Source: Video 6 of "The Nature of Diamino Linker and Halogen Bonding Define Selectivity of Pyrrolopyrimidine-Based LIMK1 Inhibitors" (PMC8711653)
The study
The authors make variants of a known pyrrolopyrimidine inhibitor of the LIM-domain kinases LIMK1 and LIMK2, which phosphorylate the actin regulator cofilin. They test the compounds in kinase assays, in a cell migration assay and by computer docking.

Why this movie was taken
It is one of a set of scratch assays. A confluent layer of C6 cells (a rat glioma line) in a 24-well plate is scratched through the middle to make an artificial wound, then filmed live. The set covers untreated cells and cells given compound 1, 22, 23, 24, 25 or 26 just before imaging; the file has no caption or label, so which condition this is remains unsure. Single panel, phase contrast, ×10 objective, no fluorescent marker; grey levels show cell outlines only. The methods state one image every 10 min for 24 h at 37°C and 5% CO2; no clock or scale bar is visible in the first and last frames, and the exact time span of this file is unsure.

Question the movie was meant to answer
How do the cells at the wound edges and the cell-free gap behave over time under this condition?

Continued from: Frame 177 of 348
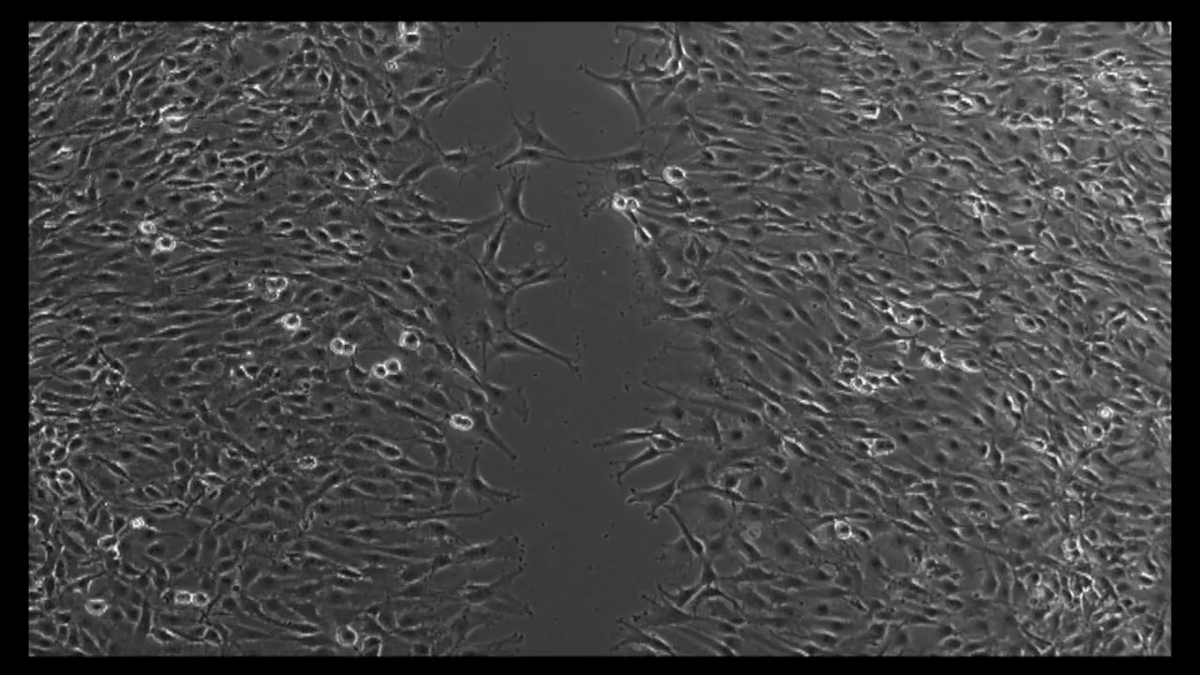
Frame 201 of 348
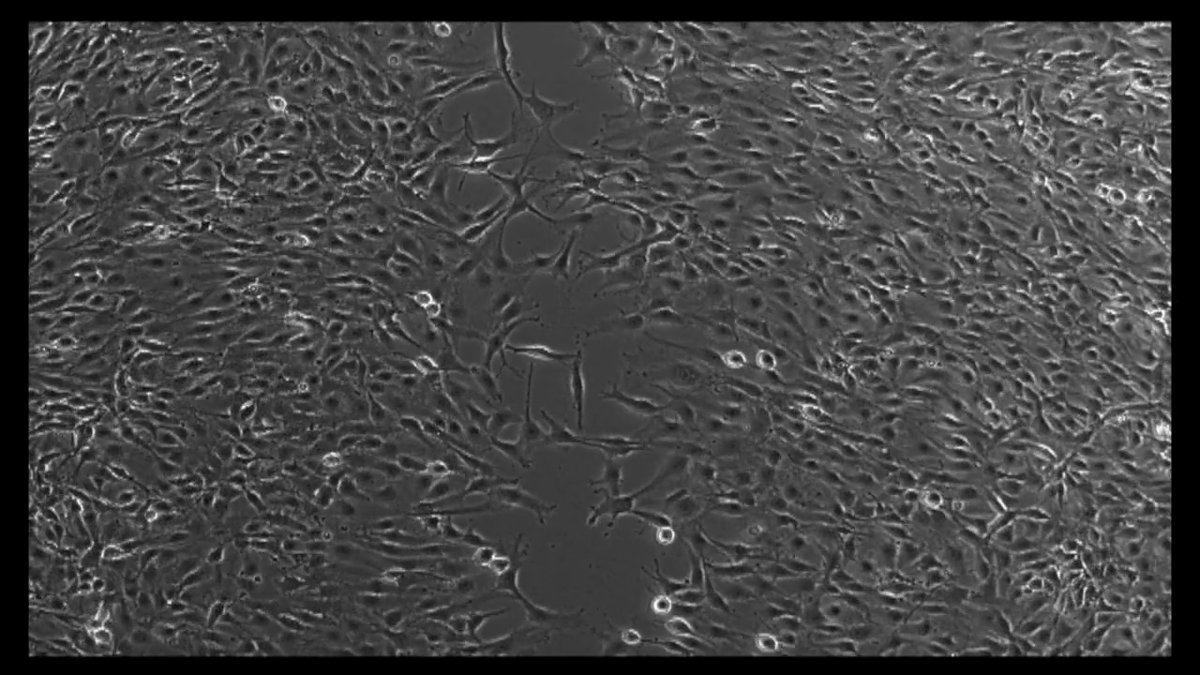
The two sheets are joining, turning the gap from one continuous strip into a chain of pockets, with about nine-tenths of it now filled. Branched cells from both margins meet across the former bridge site, and elongated cells make a second crossing further along the wound. Several leaders lie partly along the gap instead of across it, perhaps because contact with opposing cells blocks further forward protrusion. The isolated cell has slid clear of the fan-shaped cell and lies as a two-ended spindle against the opposite sheet, so its link to the damaged margin was temporary. The fan-shaped cell and a cell from the damaged margin now span the space it left.

On the damaged margin, one unusually large, flat edge cell rounded, and one image later three refractile bodies stood in its place and flattened. No other round cell touched it, so a multipolar division of an abnormal, perhaps polyploid, cell is the likelier reading. Around the widest pocket, an edge cell opposite has rounded and become a pair, while damaged-margin cells are rounded, probably in mitosis, perhaps delaying closure there. Deep in that sheet, a persistent granular, blebbed-looking cell may be dying. None of this identifies the treatment.

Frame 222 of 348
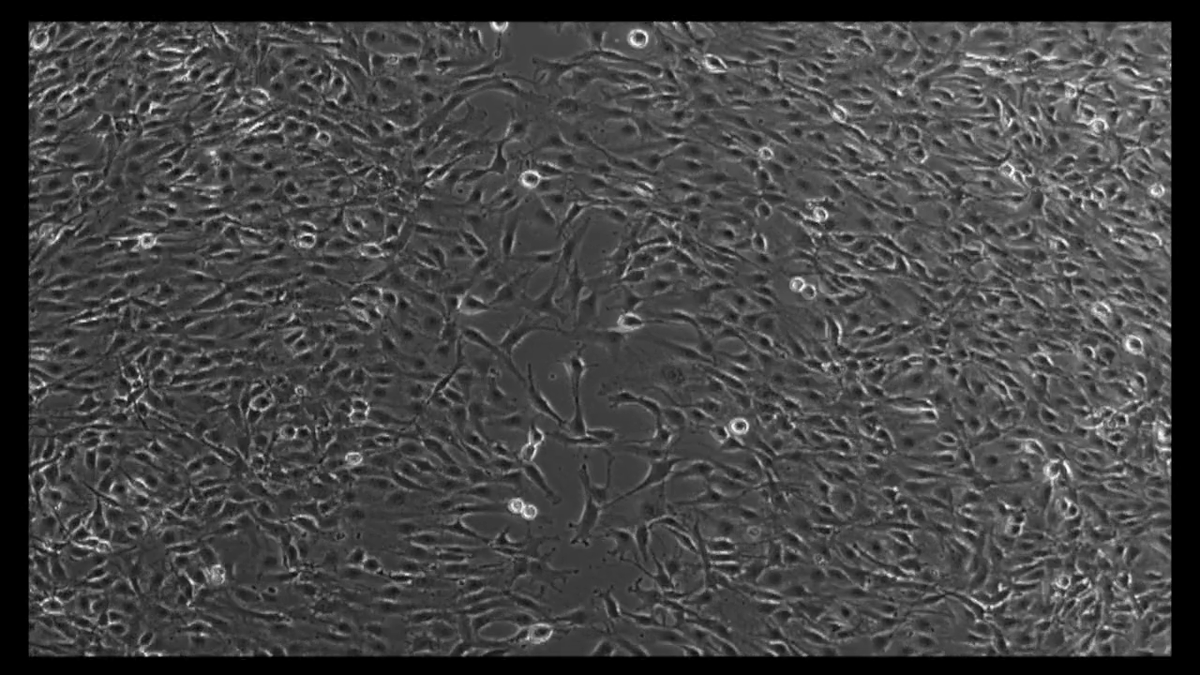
The two sheets now knit together along most of the wound: about 95% of the original gap is filled, and the remaining bare substrate lies in small, irregular pockets. The widest pocket shrank most. The rounded cells on both its sides became pairs, flattened and joined neighbours crawling inward, so any delay from mitosis was brief. Division can even help here, since each rounded cell returns two spreading ones.

The former isolated cell, now part of the opposite margin, rounded, split into a touching pair and flattened among its neighbours, so long solitary crawling did not keep it from dividing. The same cycle runs beside the second crossing, where a spindle cell on the damaged margin rounded, divided and gave two arched cells lining the pocket. Opposite, two edge cells have since rounded and paired. Elongated cells still lie along the remaining gap, perhaps because contact ahead and behind leaves that as the only free direction.

Deep in the damaged-side sheet, the blebbed-looking cell stays refractile while neighbours divide around it, supporting death or arrest. Near-complete closure shows motility is not abolished, but cannot exclude a LIMK inhibitor.

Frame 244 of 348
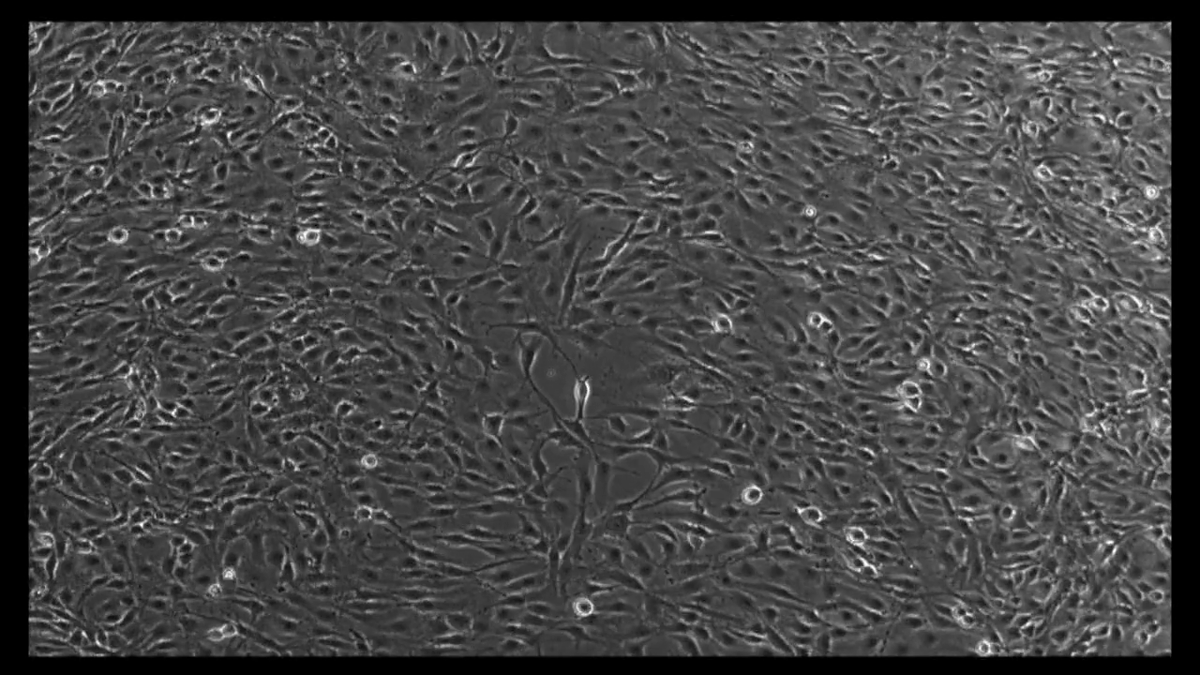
The two sheets have merged along nearly the whole wound, leaving only about 1 to 2% of the original gap bare. Bare substrate persists mainly as small pockets around the second crossing, because cells crawled into the openings on both sides of it. The edge cells that had rounded divided where pairs were visible and flattened quickly, so their daughters probably helped cover the remaining space.

At the seam, several long cells form a chain along the wound while neighbours on both sides still point across it. This supports the idea that contact from opposing sheets steers cells along the remaining gap. One of them gradually pulled in its long process and became a compact, refractile spindle; it may be entering mitosis or only losing adhesion.

Within the damaged-side sheet, one refractile cell outlasted several brief rounding-and-flattening cycles and shrank, suggesting death rather than division. Closure is nearly complete, but the treatment remains undecidable.

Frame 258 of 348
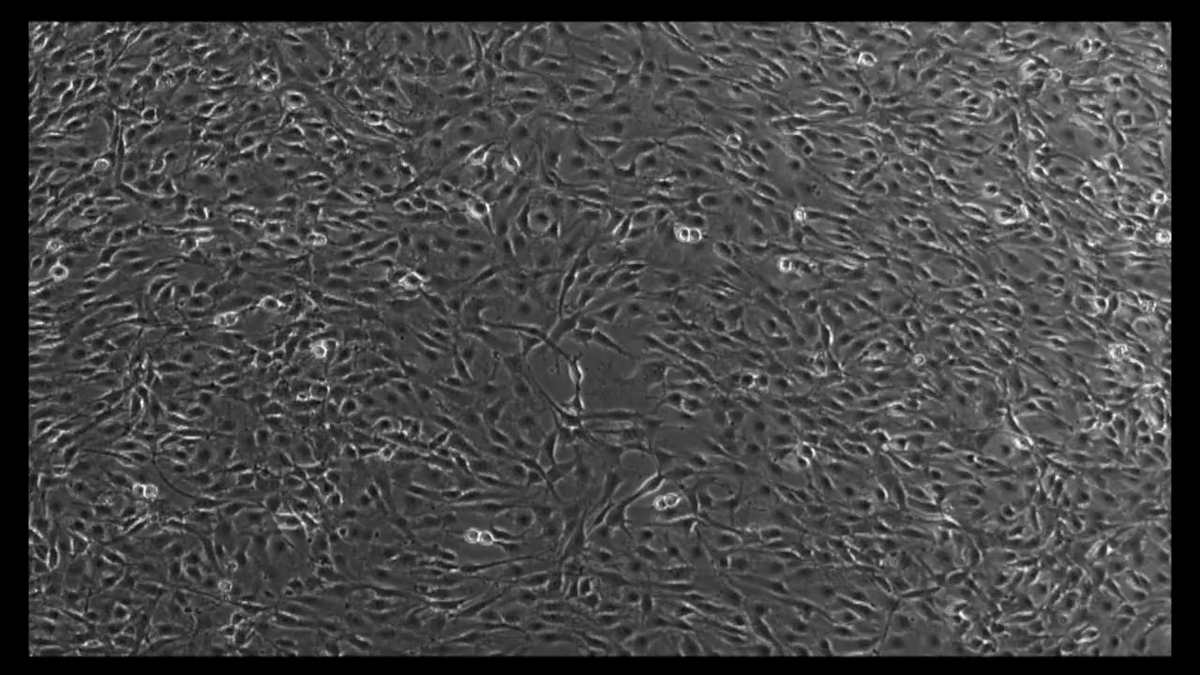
The cells lining the last pockets keep dividing and respreading while the sheets close around them. The compact spindle in the seam chain was entering mitosis, not merely losing adhesion: it rounded, split into a pair stacked along its former long axis, and its daughters stretched along that line to rejoin the chain. In other adherent cells, retraction fibres left during rounding help orient the division and guide respreading, which may explain how this alignment passed to the daughters.

A cell at the edge of the same pocket rounded, paired and flattened within this interval. Beside the lower pocket, one large rounded cell flattened before another rounded and became the pair now seen. Crawling cells have narrowed that lower opening, and elongated cells now cross between the two pockets, but the upper one shrank little.

One small refractile cell stays bright while others divide around it, so it is probably dying or poorly attached. Efficient mitosis and respreading show functional actin remodelling but do not identify the treatment.

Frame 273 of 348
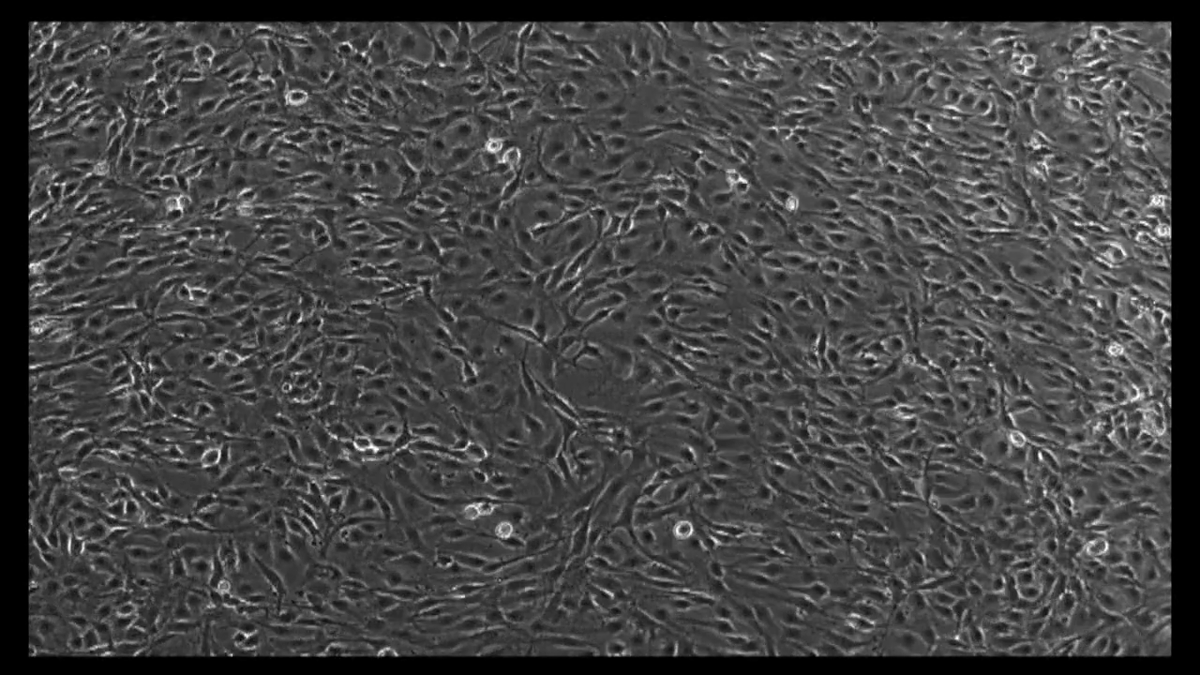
The merged sheets are covering the last bare substrate. The lower pocket is now essentially closed, as long cells pack into a stream along the former wound. The upper pocket has narrowed to one small patch, though thin lamellae may hide in phase contrast. The daughters in the seam chain dimmed and flattened, and the chain no longer stands apart from its neighbours, probably because cells on both sides spread against it.

Division beside the openings continues in relays. Near the lower one, the earlier pair flattened, another cell rounded, paired and respread, and a further cell is now round. Beside the upper one, a cell completed the same cycle. Filled space is therefore not yet visibly suppressing mitosis, although crowding often slows proliferation in other cultures.

Two small refractile cells, one in each sheet, outlasted these cycles, which favours death or poor attachment. In the damaged-side sheet, cells ring a granular body, perhaps dying. Treatment remains undecidable.

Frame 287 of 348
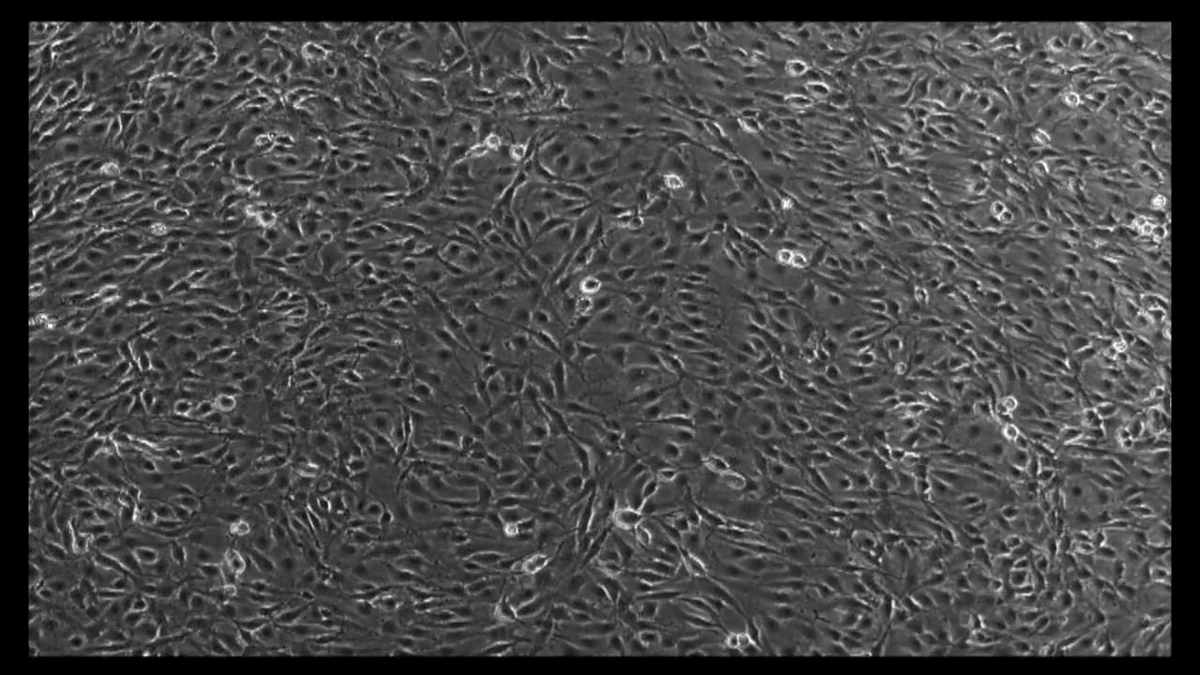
The wound's last bare patch is now essentially covered, and the culture has shifted from closing a gap to rearranging and dividing within one continuous layer. Neighbours gradually spread into the shrinking upper pocket until their outlines crossed it, although a thin lamella could still hide a tiny opening. Without a free edge, cells mostly slide past each other in local streams.

Division continues across the layer. On the damaged side of the lower seam, the round cell paired and respread, while new cells rounded along the former wound, including a large one beside the lower seam, probably entering mitosis. Closure has thus not yet imposed obvious contact inhibition, as is common for tumour lines, though counts would be needed. On the other side of the lower seam, a round cell stayed refractile while others completed the cycle, and it became smaller and more compact, which fits a dying or detaching cell better than a slow division.

The cells ringing the granular body loosened into arched streams and the body vanished from view. My suggestion that it was dying is therefore weaker, since it may simply have been a transient cell arrangement. Treatment remains undecidable.

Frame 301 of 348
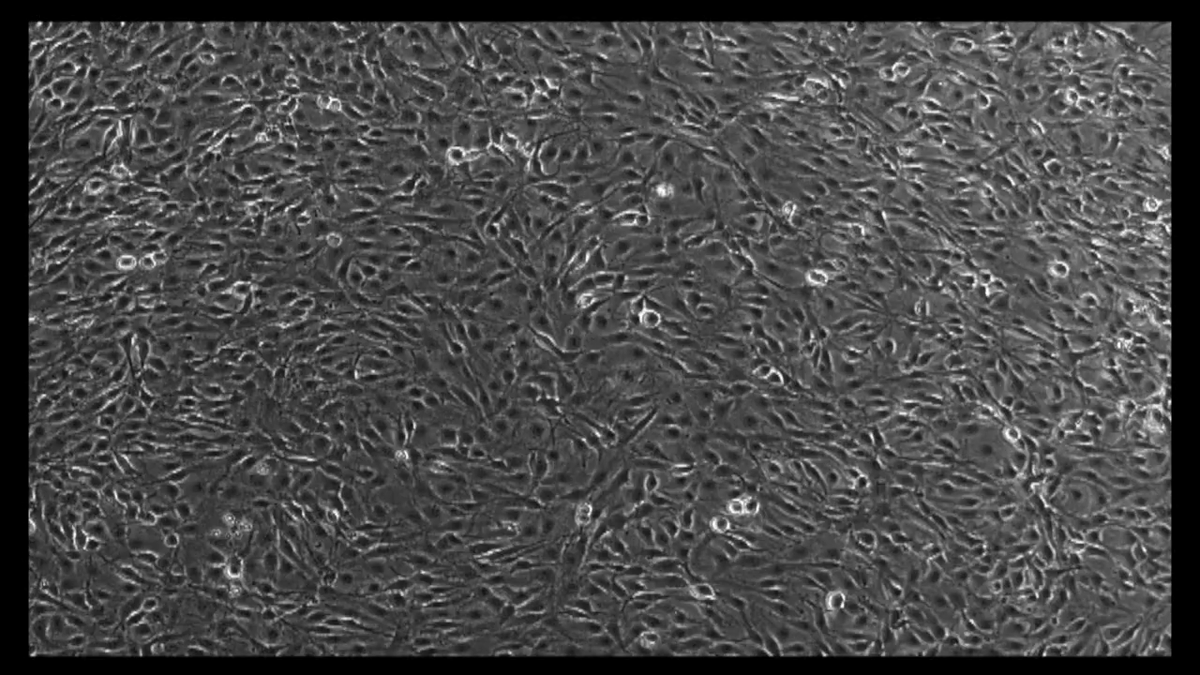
The closed layer keeps dividing and rearranging, with no clear bare wound left. Around the lower seam, cells run through mitosis in relays. Several spindle cells rounded up, became touching pairs and began flattening within this interval, while a pair already present in the upper part of one sheet respread early. Adhesion release, cytokinesis and regrip therefore still work quickly despite full contact.

The large cell that had just rounded by the lower seam split within about half an hour into a pair that flattened, an ordinary division. Nearby, a cluster of three refractile bodies arose when one of two adjacent round cells divided. Neighbouring cells can thus mimic a multipolar division, although the earlier cluster came from one oversized cell with no round neighbour.

Some cells follow another path. The compact round cell on the other side of the lower seam never paired; it broke into small bright remnants, so it probably died. One near the upper seam stayed refractile and became brighter and more compact, and a rounded cell within one sheet gave way to granular fragments; both probably are dying. Neither outcome identifies the treatment.

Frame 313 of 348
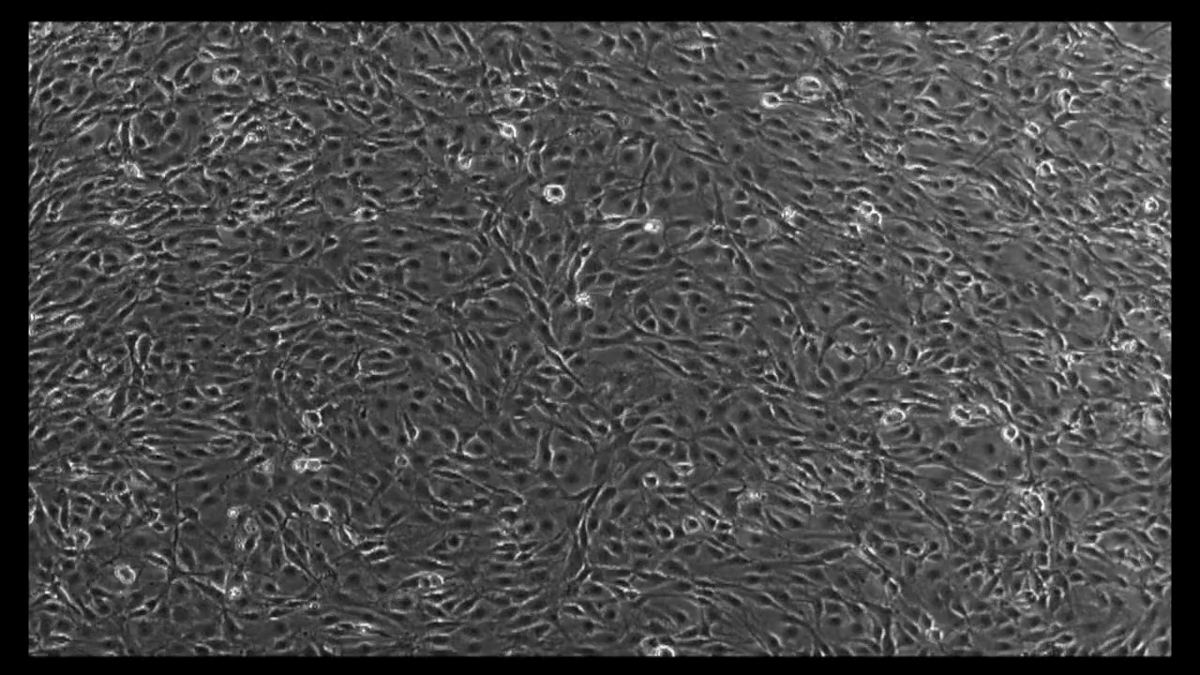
The closed layer keeps turning cells over through fast mitosis while its streams shift only a little. In one sheet, two round cells well behind the seam each become a touching pair and flatten into their neighbours, one shortly after the other, so cytokinesis and respreading take only a small part of this interval. The three-body cluster by the lower seam has dimmed and dispersed as cells flatten, which fits neighbouring divisions. A round cell within the seam's long stream also respread, and the stream now runs as a tighter chain, probably because neighbours leave it little sideways room. New round cells and pairs keep appearing, including one on the upper seam.

Other cells fail to respread. The compact refractile cell there stays bright and is displaced, perhaps carried by its neighbours, while a rounded cell just below it condensed and became granular, suggesting death. Another round cell deep in one sheet persists throughout, perhaps arrested. Such losses are far fewer than the divisions visible here, and they cannot identify the treatment.

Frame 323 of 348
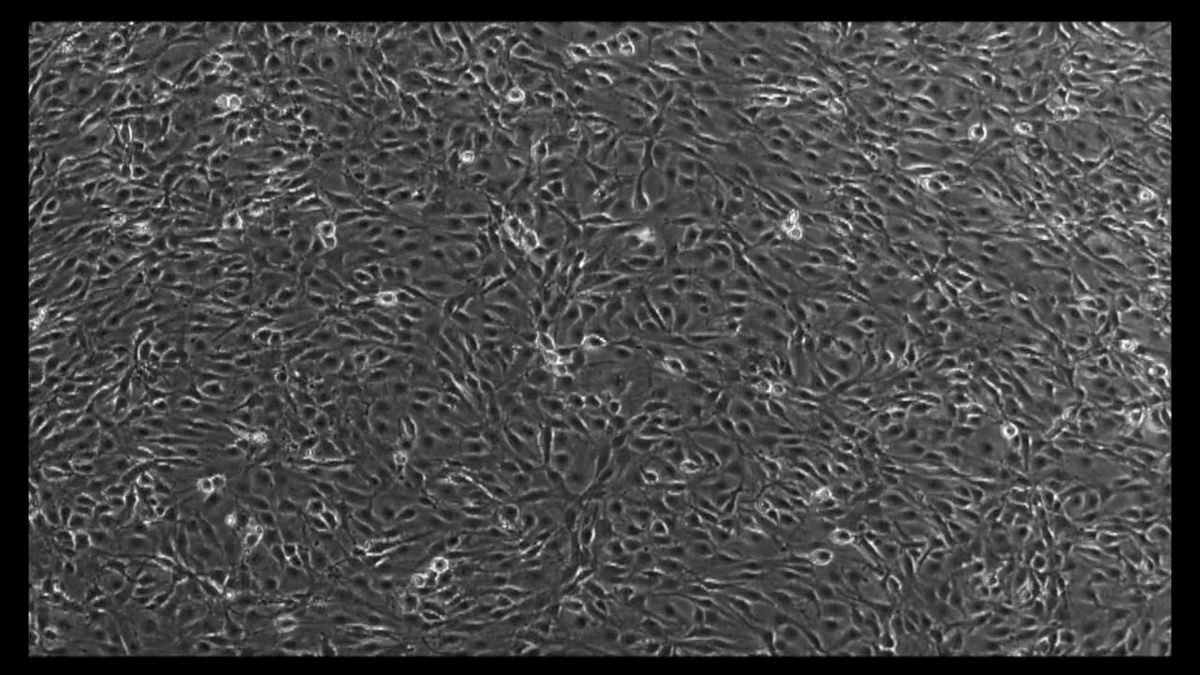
Mitosis is now briefly breaking up the seam's spindle chain, although the closed layer as a whole barely rearranges. The large round cell at the upper seam splits into a pair, which dims and flattens by the end of the interval. Soon afterwards, several spindle cells along the chain round up and form pairs or clusters, so the stream loses some of its continuous long outlines. Dividing cells probably loosen their adhesions and stop holding the alignment until their daughters respread.

In the sheet beside it, one cell goes through the whole sequence of rounding, pairing and early flattening. Another spindle cell gathers into a bright body with drawn-out ends, probably entering mitosis while retraction fibres still tether it.

The smaller compact cell near the seam does not visibly divide and loses its sharp edge, and the granular cell below it vanishes from its former place, which favours breakdown or detachment. A few round cells elsewhere persist, perhaps delayed. Treatment remains undecidable.

